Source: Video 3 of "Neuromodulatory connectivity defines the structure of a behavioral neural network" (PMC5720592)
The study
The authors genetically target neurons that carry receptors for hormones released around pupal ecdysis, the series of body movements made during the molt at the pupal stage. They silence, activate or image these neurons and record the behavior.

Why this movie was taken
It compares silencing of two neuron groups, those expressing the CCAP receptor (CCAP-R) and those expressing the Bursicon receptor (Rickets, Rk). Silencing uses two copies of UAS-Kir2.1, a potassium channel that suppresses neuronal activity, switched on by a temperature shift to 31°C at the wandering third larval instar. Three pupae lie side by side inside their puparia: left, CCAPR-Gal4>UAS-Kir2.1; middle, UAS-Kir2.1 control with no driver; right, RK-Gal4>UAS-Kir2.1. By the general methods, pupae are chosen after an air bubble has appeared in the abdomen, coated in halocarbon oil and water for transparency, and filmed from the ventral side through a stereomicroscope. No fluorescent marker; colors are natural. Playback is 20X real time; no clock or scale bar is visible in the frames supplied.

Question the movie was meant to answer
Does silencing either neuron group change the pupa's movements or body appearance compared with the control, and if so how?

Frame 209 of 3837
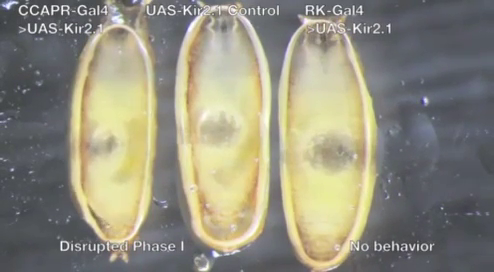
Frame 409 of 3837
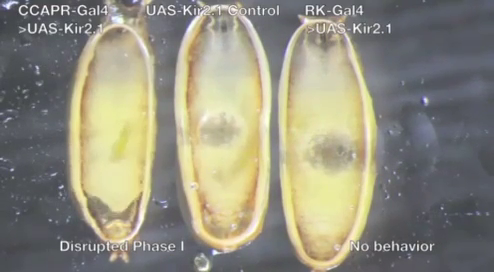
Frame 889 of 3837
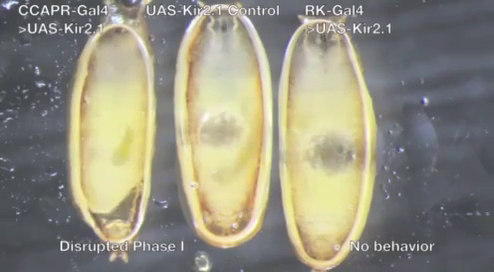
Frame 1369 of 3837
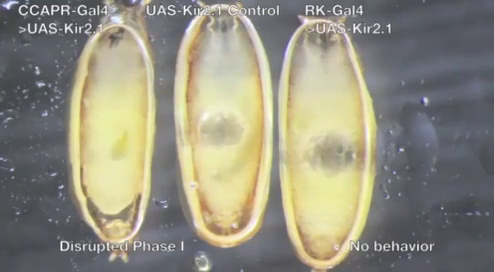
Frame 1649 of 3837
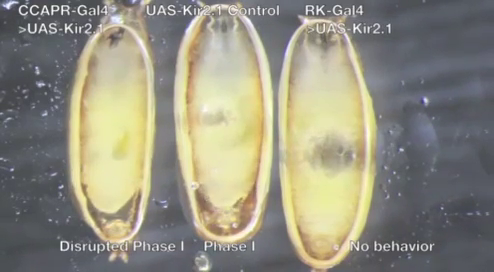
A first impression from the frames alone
A one-off head-end event in the CCAPR-silenced pupa falls about when its Phase II should have begun. Seen: the dark mouthparts are absent at frame 986, visible at 1095, and stay visible to the end. They appear together with a strong pull of the flank away from the control. By the notes this animal started at about frame 200, so the event comes roughly 790-895 frames after onset. The control ran Phase I from about 1580 to 2395 (about 815 frames), and its mouthparts were thrown aside at about 2479 (about 900 frames after onset). Inference: a phase timer or hormone pulse may still arrive on schedule with CCAP-R cells silenced and produce one abortive, ecdysis-like front-end movement that cannot develop into swings. Earlier notes treated it only as leaked pressure or a roll. The timing match comes from one animal and may be coincidence.

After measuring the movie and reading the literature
Sudden mouthpart exposure in a silenced pupa
In the one filmed fly pupa with silenced CCAP-receptor neurons, the old larval mouthparts suddenly came into view about nine minutes after movements began, but the cause is untested and the match to a hidden timer rests on one animal, while the same stages in normal pupae vary widely in time.

During pupal ecdysis a fly first lifts and rolls its abdomen (Phase I), driving an air bubble out behind it, and then swings from side to side (Phase II), everting the head and casting off the larval mouthparts. In this movie the one pupa with silenced CCAP-receptor neurons never swings, yet its mouthparts suddenly appear about when Phase II should have begun.

The decisive tests cannot be run: no other movie opened (0 of 4) shows this genotype, and no calcium imaging of it exists here. What is seen is one event in one animal. The mouthpart image is flat until frame 1072, at full strength at 1079, and stays to the end. Frame 1079 is a keyframe, so the true moment is between 1058 and 1079. Case, gut and fat body stay put, so the animal did not roll as a whole. A leftward pull, the longest so far, spans the jump.

The cause is untested. For a timer: 812-875 frames from onset, against about 812 for Phase I in the control alongside; and in 4 of 4 timed controls the dark mouthparts were displaced only at or after Phase II onset. That counts against my preferred, purely mechanical reading. For the mechanical reading: separation at the head tip starts before Phase II in 4 of 4 controls, though by only about 14 frames in this movie, and its timing varies from about 0.4 to 0.98 of Phase I. Mouthpart displacement also varies, from about 7.6 to 13 minutes, so a nine-minute event cannot test a timer. Nothing switches afterwards: contractions fade smoothly, left-right alternation continues, and later equal pulls do nothing more. High on the flank the pull is no stronger than other Phase I pulls, while the control's swings are three to four times larger.

I put the mechanical reading at about one half and an abortive switch at about one quarter. The same group later reported a single partial swing-like movement where Phase II normally begins when CCAP-secreting neurons are silenced, and proposed that the transition is attempted but not maintained (PMC8331185). Only the receptor-side manipulation and the mouthpart exposure would be new. The source paper shows the end state with visible mouthparts (Figure 2B) and a bar of irregular contractions (Figure 2C); the passages read do not mention the event.

Confirmed observation, undecided mechanism, low interest. The deciding test is mouthpart time against bubble expulsion in many silenced pupae, with muscle imaging for a partial swing.

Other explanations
1) Abortive Phase II attempt on a preserved signal (about 0.25). For: 812-875 frames against the side-by-side control's Phase I of about 812; mouthpart exposure is a Phase II feature in 4 of 4 controls; longest pull so far; PMC8331185 reports one partial swing when CCAP-secreting neurons are silenced. Against: 1 silenced animal; control mouthpart displacement falls anywhere from about 7.6 to 13 min after onset (30 frames/s assumed, n = 4), so a silenced value of 9.0-9.7 min lies in a range too wide to test a timer; upper-flank amplitude equals ordinary Phase I pulls; no change of behavior afterwards. A posterior-only partial swing cannot be excluded in this ventral view. 2) Chance release unrelated to any pull or signal (about 0.13). For: one event, many pulls. Against: it falls in the largest pull so far. 3) Optical change only, such as fluid draining or mouthparts pressed to the wall (about 0.10). For: mouthparts were faintly visible, then veiled, early on. Against: the layout of the dark shape also changes. 4) Whole-animal roll, drift or codec artefact (about 0.02): landmarks, gut and fat front stable, change lasts about 2,750 frames.

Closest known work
Nearest: PMC8331185 (Elliott et al. 2021, opened, passages). Silencing CCAP-secreting neurons leaves P1 normal and P2/P3 absent, but 'a single, partial swing-like movement is observed after numerous P1 bouts, suggesting that the transition to P2 may be attempted but is not maintained'; Fig. 9E marks it where P2 typically begins (N = 10 pupae in the mean trace). SAME: one event near the expected switch, no later swings, and the abortive-switch idea. DIFFERENT: hormone source silenced there, receptor cells here; muscle calcium there, only mouthpart exposure and a pull here. Left as new: the receptor-side manipulation and the mouthpart exposure, in one animal. PMC4581697 (Kim et al. 2015, opened, passages): ablating CCAP/bursicon (CAMB) neurons prolongs pre-ecdysis, which weakens after 10 min and ends at about 26 min; same slow fading, no head event in the passages read. PMC5158135 and PMC8716061: search results only, not opened.

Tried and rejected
Whole-case movement or large roll: rejected. Codec artefact: the step falls on a keyframe, so timing loosens to 1058-1079, but the change persists. Behavioral switch at 1079: no break found in posterior motion or left-right alternation. Swing-like travel up the flank: not distinguishable from Phase I pulls, while the same measure finds the control's swings. Fixed head-event time: not supported, 4 controls scatter. Two scripts failed and gave no data. Not run: replicates of the silenced genotype (none filmed), calcium imaging, rotation of head tissue alone. Minutes assume 30 frames/s, which I did not verify; fractions of Phase I do not depend on it.

